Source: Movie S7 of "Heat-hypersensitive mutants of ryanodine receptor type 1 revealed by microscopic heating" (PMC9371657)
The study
The authors use a focused infrared laser to warm cells locally for seconds while imaging calcium. They compare normal RyR1, a calcium-release channel, with mutants linked to malignant hyperthermia, in HEK293 cells and in mouse skeletal muscle.

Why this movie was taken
It is part of the muscle experiments. It shows a single flexor digitorum brevis muscle fibre isolated from a heterozygous mouse carrying the RyR1 mutation R2509C; a wild-type fibre is filmed separately. The fibre is loaded with the calcium indicator Cal-520 (green, brighter when calcium rises). Confocal imaging, one panel. Base temperature 23 °C; the heat pulse raises it by about 3.5 °C. The printed clock runs from -4.956 s to 10.033 s over 125 frames, about 0.12 s apart. Heating probably starts at 0 s, and the paper's figure gives 5 s as during heating; the exact end of the pulse and the laser position are not given here. Scale bar 50 µm.

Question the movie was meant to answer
Does the fibre's calcium signal, or the fibre itself, change around a small heat pulse, and if so when and where?

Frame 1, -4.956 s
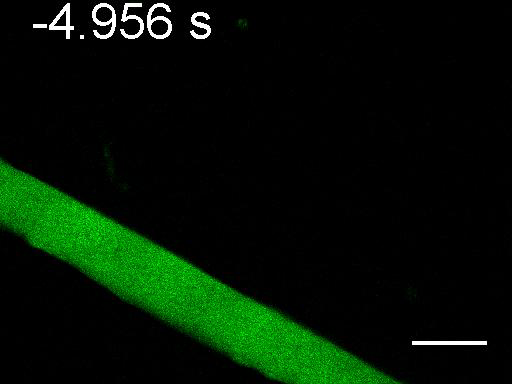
The muscle fibre is at rest, with its calcium stores apparently closed enough to keep the cytosol quiet about 5 s before the expected heat pulse. It is one long multinucleate cell packed with myofibrils, each wrapped in sarcoplasmic reticulum (SR), the calcium store. Normally an action potential runs down the T-tubules, the voltage sensor Cav1.1 mechanically opens RyR1, and calcium leaves the SR and binds troponin so that the sarcomeres shorten; SERCA pumps then return it.

This fibre carries R2509C on one allele, so its tetrameric channels probably mix mutant and normal subunits. Malignant hyperthermia mutations are known to make RyR1 open or leak more easily. The experiment asks whether about 3.5 °C of warming, with no nerve signal, is enough to release calcium.

Cal-520 is fairly even along the roughly 40 µm wide fibre, with no local hot spot or wave, and the edges are straight, as expected of a relaxed cell. The grain is mostly detector noise, and sarcomeres are not resolved. Since Cal-520 is a single-wavelength dye, this brightness also depends on dye loading, so it cannot tell us whether the mutant's resting calcium is already raised; only changes from this baseline will be informative.

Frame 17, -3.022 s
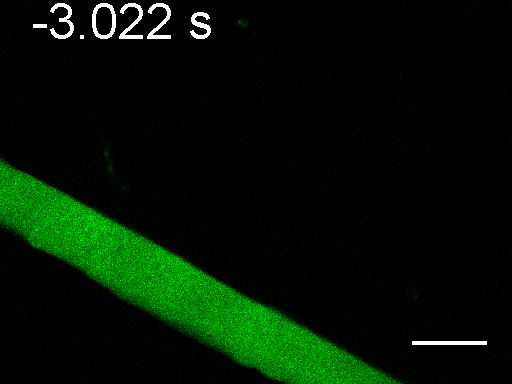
The fibre stays at rest through these two seconds: Cal-520 neither rises nor falls beyond the flicker between neighbouring frames, no spark or wave appears along its length, and its edges hold their position, so the sarcomeres are not shortening. At 23 °C, then, any calcium leaking through the mixed mutant and normal RyR1 channels is probably small enough for SERCA and the surface-membrane pumps to match it, leaving a steady cytosolic level. A steady signal does not mean there is no leak, since a constant leak balanced by uptake would look the same, and brief local releases could be lost in the noise.

This gives a stable baseline: over this interval the fibre shows no spontaneous release or twitching, and no obvious dye bleaching, that could later be mistaken for a response to heat.

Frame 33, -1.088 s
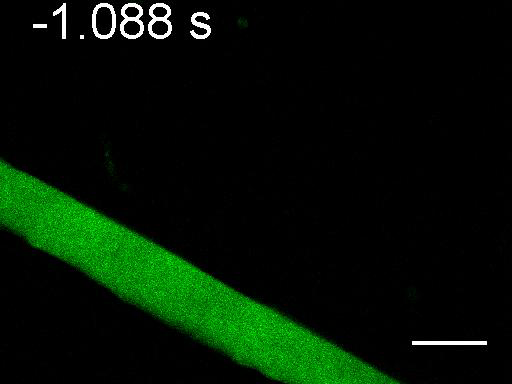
The fibre remains at rest up to about 1 s before the expected heat pulse: Cal-520 stays level along the visible length, no local release or wave appears, and the fibre's edges do not move, so the sarcomeres are not shortening. Together with the earlier frames, this gives nearly 4 s in which release through the mixed RyR1 channels and calcium removal appear to stay in balance at 23 °C.

That length of quiet matters for what follows. If this fibre were prone to frequent spontaneous waves or twitches, some would probably have shown by now, so a sustained rise beginning just after 0 s would be hard to put down to chance. It does not exclude rarer spontaneous events, and it says nothing yet about how the mutant channels respond to warmth.

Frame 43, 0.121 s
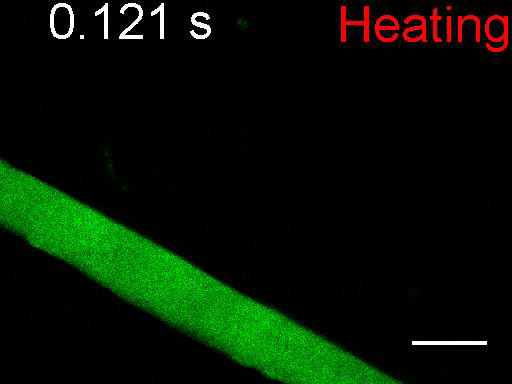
The fibre is already releasing calcium as warming starts. Cal-520 stays level until about -0.1 s, is about 2% above baseline at 0.000 s and about 5% above at 0.121 s, against a resting scatter of about 0.3%. The heating label is absent at 0.000 s and on at 0.121 s, which confirms a start near 0 s.

The rise begins along nearly the whole visible length within a frame or two, with no spark or travelling front. It is nothing like an action potential, which would open RyR1 throughout the fibre and produce a large transient within milliseconds. A prompt, small, graded rise fits warmth making many mixed mutant and normal channels open a little more often, so that leak at once exceeds what SERCA and the buffers take up. Warming usually dims fluorescent dyes [PMC4204065], so the true calcium rise is probably larger than the signal shows.

The fibre's edges have not yet moved by more than about 0.1 µm, so there is no clear sign of shortening.

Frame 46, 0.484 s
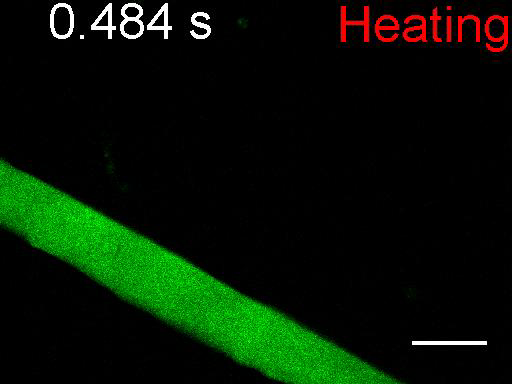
The fibre's cytosolic calcium is climbing steadily half a second into heating. Cal-520 has gone from about 5% above baseline at 0.121 s to about 10% at 0.484 s. It rises across the whole width and along the whole visible length, with no spark or travelling wave. The end of the visible stretch farthest from the faint dye-bearing strand beside the fibre lags by 0.1-0.2 s and rises less, probably because it is heated less.

This evenness suits many RyR1 channels leaking a little more at once rather than one site igniting a wave. SERCA probably speeds up with warmth too, and buffers such as parvalbumin and troponin are filling, yet release through the mixed channels is clearly gaining more than removal.

The fibre itself also begins to change: it is about 0.3 µm wider, almost entirely by its edge facing that strand moving outward. This may be the first trace of contraction, as a muscle cell keeps its volume when it shortens, but it is very small.

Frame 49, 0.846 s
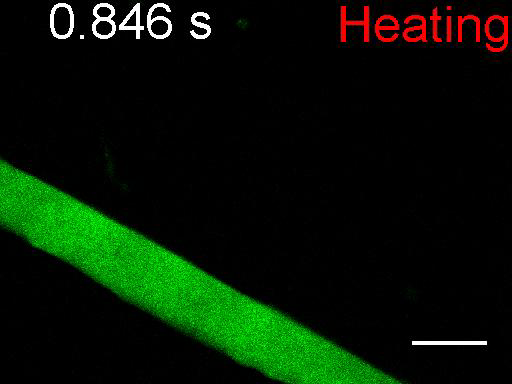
The fibre's cytosolic calcium keeps rising under heating: Cal-520 goes from about 10% above baseline at 0.484 s to 13-14% at 0.846 s. The gain is spread along the whole visible length, with no spark, local source or travelling front. Heating of the dye itself would work against it.

Gradual, even brightening suits a widespread increase in SR leak, probably because warmth makes the mixed RyR1 channels open more often, so that release outpaces SERCA and buffering. One frame takes about 0.12 s, however, so faster local events could be blurred together, and calcium from another source is not excluded.

The fibre is now about 0.5 µm wider than at rest, still mostly by the edge facing the dye-bearing strand, while the faint material beside it stays put. That points to the fibre itself moving, perhaps as calcium on troponin begins to activate weak force, although sarcomere length cannot be read here and a small tilt or focus change remains possible.

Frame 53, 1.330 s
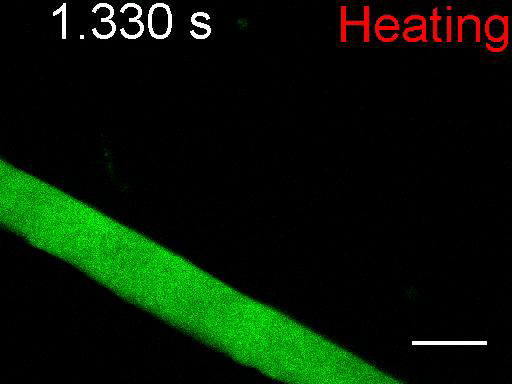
The fibre's cytosolic calcium goes on rising, but more slowly. Cal-520 goes from 13-14% above baseline at 0.846 s to about 17% at 1.330 s, a rate that has dropped from about 10% to about 7% per second. It has not levelled off.

The slowing fits a leak that stepped up early, after which SERCA works harder as calcium rises and some of the released calcium is taken up by buffers. A gradually emptying SR would also reduce the driving force, though nothing here reports SR calcium. No region has reached the point where calcium-induced release spreads as a wave, so warming has not set off runaway release.

The fibre is about 0.6 µm wider than at rest, again almost all by movement of one edge. The widening grows with calcium rather than stepping up with the heat, which fits a weak calcium-driven contraction better than direct thermal swelling.

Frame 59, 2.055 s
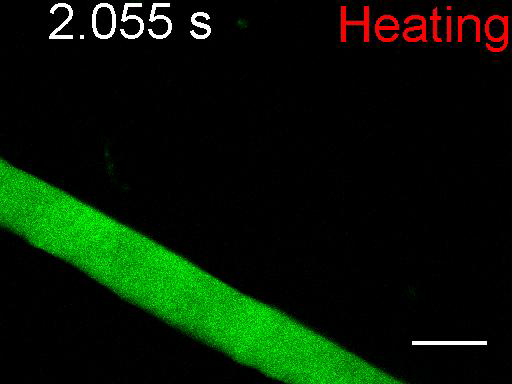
The fibre's cytosolic calcium is still building under continued heating: Cal-520 goes from about 17% above baseline at 1.330 s to about 21% at 2.055 s, without a jump between neighbouring frames. The rate has eased to about 5% per second.

The slow pace is informative. If the warmed water reaches its new temperature within a fraction of a second, as is usual with focused infrared heating, a direct effect on the dye should have settled by now. A continuing climb fits better with calcium accumulating because SR leak, probably through the mixed RyR1 channels, exceeds SERCA uptake while buffers such as parvalbumin gradually fill.

The brightening has no travelling front, so regenerative release is not evident. The fibre has widened to about 0.7-0.8 µm above its resting width, keeping pace with the calcium signal, so weak activation of the sarcomeres is becoming a reasonable reading.

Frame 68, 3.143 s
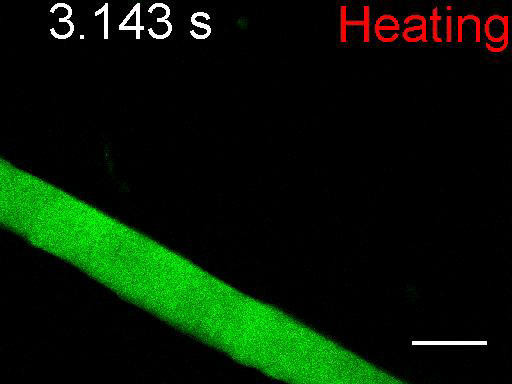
The fibre's cytosolic calcium keeps rising through a third second of warming. Cal-520 goes from about 21% above baseline at 2.055 s to about 24% at 3.143 s, now at about 3% per second, and evenly enough that no spark or travelling front appears.

The early fast phase has therefore given way to a slow, nearly steady climb. SERCA, probably also sped up by warmth, is removing most of the extra calcium but not all of it, so leak through the mixed RyR1 channels still exceeds uptake. Calcium-induced release has not visibly become self-sustaining, since that should accelerate rather than slow.

The fibre is about 0.9 µm wider than at rest, a little over 2%, and its ends in view lean slightly toward the dye-bearing strand. A fibre of constant volume would have to shorten by a few per cent to widen this much. I cannot see the sarcomeres or the fibre's ends to confirm it, and a focus shift could contribute.

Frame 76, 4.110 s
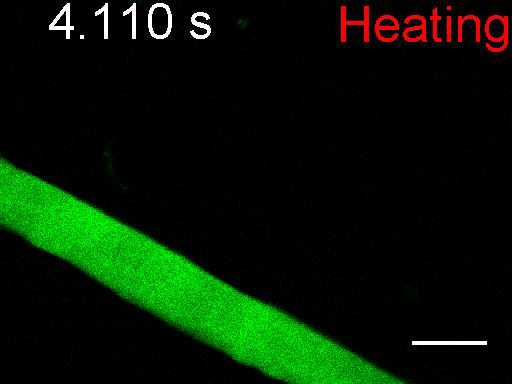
The fibre is still adding to its cytosolic calcium after four seconds of warming: Cal-520 goes from about 24% above baseline at 3.143 s to about 27% at 4.110 s, with no spark, front or jump. The fibre has also widened further, to about 1.1 µm above its 39 µm resting width.

A single burst of release would probably have been largely cleared by SERCA over these seconds, so calcium is more likely still leaking into the cytosol, probably through the mixed RyR1 channels. The SR also does not seem to have emptied enough to let the signal fall. A wild-type fibre filmed separately with the same 3.5 °C rise instead dims by about 5% and does not widen, so the rise is not simply what warmth does to Cal-520 in any fibre. One fibre of each kind cannot by itself pin the leak on R2509C.

If heat is sustaining the leak, cooling should let calcium fall, unless release has by then become self-sustaining.

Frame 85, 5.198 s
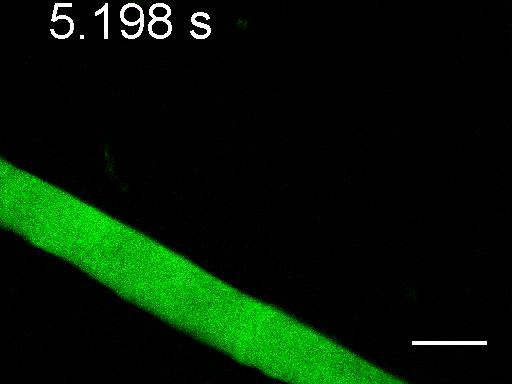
The fibre's calcium reaches its peak at the end of heating and then drops sharply. The heating label is still on at 4.956 s and gone at 5.077 s, so the pulse lasted about 5 s. Cal-520 climbs slowly to about 29% above baseline at 4.956 s, so leak was still slightly ahead of uptake. It is still about 28% at 5.077 s, then falls to about 22% at 5.198 s, losing nearly a quarter of the rise in one frame.

Cooling alone should brighten the dye and slow SERCA, so a drop this fast means that the leak itself probably falls almost as soon as warmth leaves. Warmth therefore seems to hold the mixed RyR1 channels in a leakier state that reverses at once, rather than triggering release that carries on unaided.

The fibre's width peaks about 1.2 µm, or 3%, above rest and has only just begun to recede. A brief lag behind calcium is what a relaxing muscle would show, though the difference is small.

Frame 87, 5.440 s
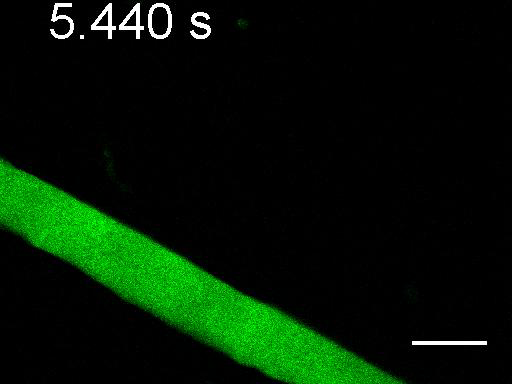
The fibre's cytosolic calcium is falling fast just after heating ends. Cal-520 drops from about 22% above baseline at 5.198 s to about 17% at 5.440 s along the whole visible length, so some 40% of the rise has gone within about 0.4 s of the pulse ending.

Cooling should brighten the dye and slow SERCA, so this fall points to leak through the mixed RyR1 channels dropping faster than uptake does. The extra opening then depends on warmth and reverses when it leaves, and SERCA and buffers such as parvalbumin regain control. A focus shift is an unlikely cause, because the middle of the fibre dims as much as the rest.

The dimming has no starting site or front. The fibre's widened edge is returning too: it is now about 0.9 µm wider than at rest, down from about 1.1 µm. Calcium and shape recovering together suit a weak contraction relaxing.

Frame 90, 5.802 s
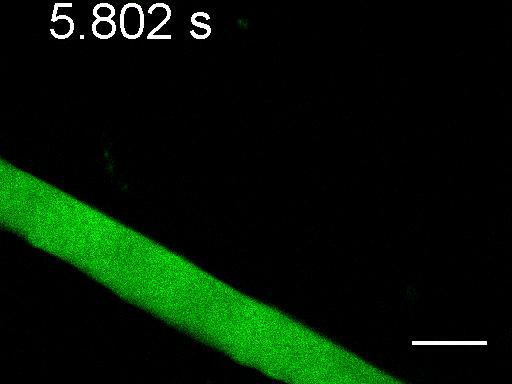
The fibre continues to clear its extra cytosolic calcium about 0.8 s after heating ends. Cal-520 falls from about 17% above baseline at 5.440 s to about 13% at 5.802 s along the whole visible length, so more than half of the rise has gone. The fall is already slower than in the first few frames after the pulse.

A fast phase followed by a slower one makes sense: once warmth leaves, the mixed RyR1 channels probably leak less almost at once, and SERCA then works through what remains at 23 °C. Parvalbumin that filled during heating would now give calcium back and prolong the later part.

The fibre has narrowed to about 0.6 µm above its resting width, following the calcium down. No spark or wave appears, so there is no sign so far of delayed regenerative release after the pulse.

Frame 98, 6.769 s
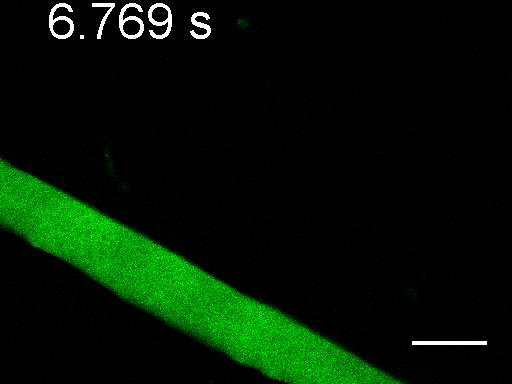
The fibre goes on clearing calcium from about 0.8 to 1.8 s after heating ends, at a slower rate. Cal-520 falls from about 13% above baseline at 5.802 s to about 9% at 6.769 s along the whole visible length, so roughly a third of the peak rise is left. SERCA is probably still gaining on the leak, while buffers returning their calcium slow the fall.

The absence of a rebound is useful. In HeLa cells and WI-38 fibroblasts, calcium falls during a brief heat pulse and overshoots after it, through IP3 receptors [PMC8921355]. This fibre does the reverse: calcium rose with warmth and falls on cooling. That argues against the same mechanism and suits release channels that warmth itself makes leakier.

No spark or wave appears, and the fibre is still about 0.5 µm wider than at rest, with its shape returning more slowly now. Neither the warming nor its end has set off self-sustaining release.

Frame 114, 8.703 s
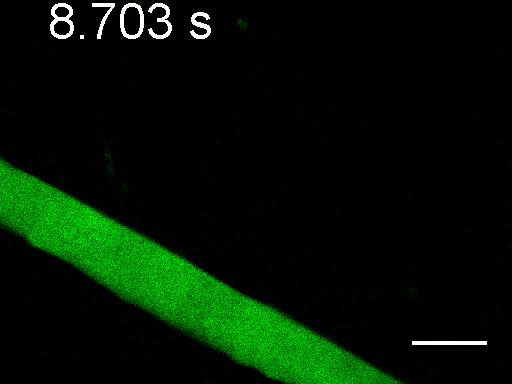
The fibre's cytosolic calcium settles slowly toward rest 3.7 s after heating ends. Cal-520 falls from about 9% above baseline at 6.769 s to about 6% at 8.703 s along the whole visible length, a slow tail without steps.

The tail suits SERCA working at 23 °C while parvalbumin and other buffers hand calcium back. Bleaching is unlikely to account for it, as the signal did not decline over the 5 s before heating. The firmer point is that calcium does not climb again. A release that had become self-sustaining should have kept calcium high or spread as a wave by now, so the rise depended on continued warmth. That applies to this mild pulse in this fibre and does not rule out runaway release with stronger or longer heating.

The fibre remains 0.3-0.4 µm wider than at rest, so its shape, like its calcium, is most of the way back.

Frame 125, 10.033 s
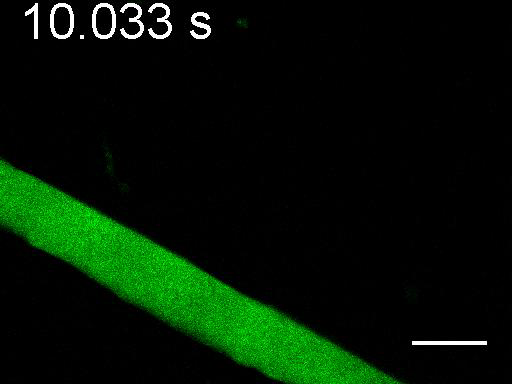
The fibre ends the recording nearly, but not fully, recovered. Cal-520 is almost flat from 8.703 s to 10.033 s, at about 6% above its pre-heat level, so about four fifths of the rise has been cleared 5 s after heating stopped. The fibre is still about 0.4 µm wider than at rest. Leak through RyR1 and removal are again close to balance, with the small remainder perhaps calcium coming off slow buffers, or a slight change in the fibre's position.

Over the whole movie, the fibre answered about 3.5 °C of warming with a prompt, graded rise in calcium that lasted as long as the heat and reversed when it ended. It also widened slightly, by up to 3%, in step with calcium. It showed no wave and no self-sustaining release. Heat-opened mixed RyR1 channels remain the likeliest source. Warmth usually raises SERCA activity and dims dyes, so neither would produce this rise. Assigning it to R2509C needs many fibres of both genotypes and RyR1 block.

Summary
In resting muscle, RyR1 holds calcium in the SR while SERCA returns whatever leaks out. Cytosolic calcium reflects the balance of leak, uptake and buffering. This R2509C heterozygous fibre was quiet from -4.956 s to about 0 s, with steady Cal-520 and still edges. Heating was labelled from 0.121 to 4.956 s. Cal-520 began to rise at 0 s and was about 5% above baseline at 0.121 s, 10% at 0.484 s, 21% at 2.055 s and 29% at 4.956 s: fast at first, then a slow climb without a plateau. It rose along the whole visible length, without sparks or waves. The fibre also widened gradually, by up to about 1.2 µm (3%), mostly at one edge, in step with calcium. The likeliest cause is warmth making mixed mutant and normal RyR1 channels leak faster than SERCA and buffers could compensate. When heating ended, the signal fell at once, losing about 40% of the rise in 0.4 s, then more slowly, to about 6% above baseline at 10.033 s. No rebound or self-sustaining release appeared.

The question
Yes. Calcium rises from the first frame or two of heating, throughout the visible fibre, keeps rising until the heat stops, and is about four fifths recovered 5 s later. The end of the stretch farthest from the dye-bearing strand responds slightly later and less, probably because it is heated less. The fibre itself widens slightly and reversibly, which suits a weak contraction, although sarcomeres are not resolved and tilt or focus could contribute. A wild-type fibre filmed separately with the same temperature rise dims by 5-6% and does not widen. The difference fits an effect of R2509C, but one fibre of each kind, without RyR1 block, cannot prove it or show that RyR1 is the source.

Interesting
1. The wild-type fibre's dimming probably shows the dye's own response to heat, with some real fall in calcium possible. If Cal-520 dims similarly here, the 29% rise understates the calcium change. Moderate confidence. Test by heating calcium-saturated dye, or a calcium-insensitive dye inside fibres.

2. The fall on cooling is faster than the slow climb before it, with a component of about 0.2 s followed by one of 1-2 s. Leak through RyR1 may switch off almost as quickly as temperature drops, after which SERCA and buffers such as parvalbumin set the slow tail. High confidence in the two phases, low in the causes. Test with measured temperature, partial SERCA inhibition and parvalbumin-deficient fibres.

3. The widening follows calcium rather than the on-off heat. Calcium may just reach the level at which troponin allows weak force, well short of a wave or full contracture. Heart and muscle cells can also contract with heat alone, but that work used about 38 °C or more [PMC8921355], warmer than this fibre. Moderate confidence in the widening, low in the cause. Test with sarcomere-length or force measurements, a myosin inhibitor and RyR1 block.

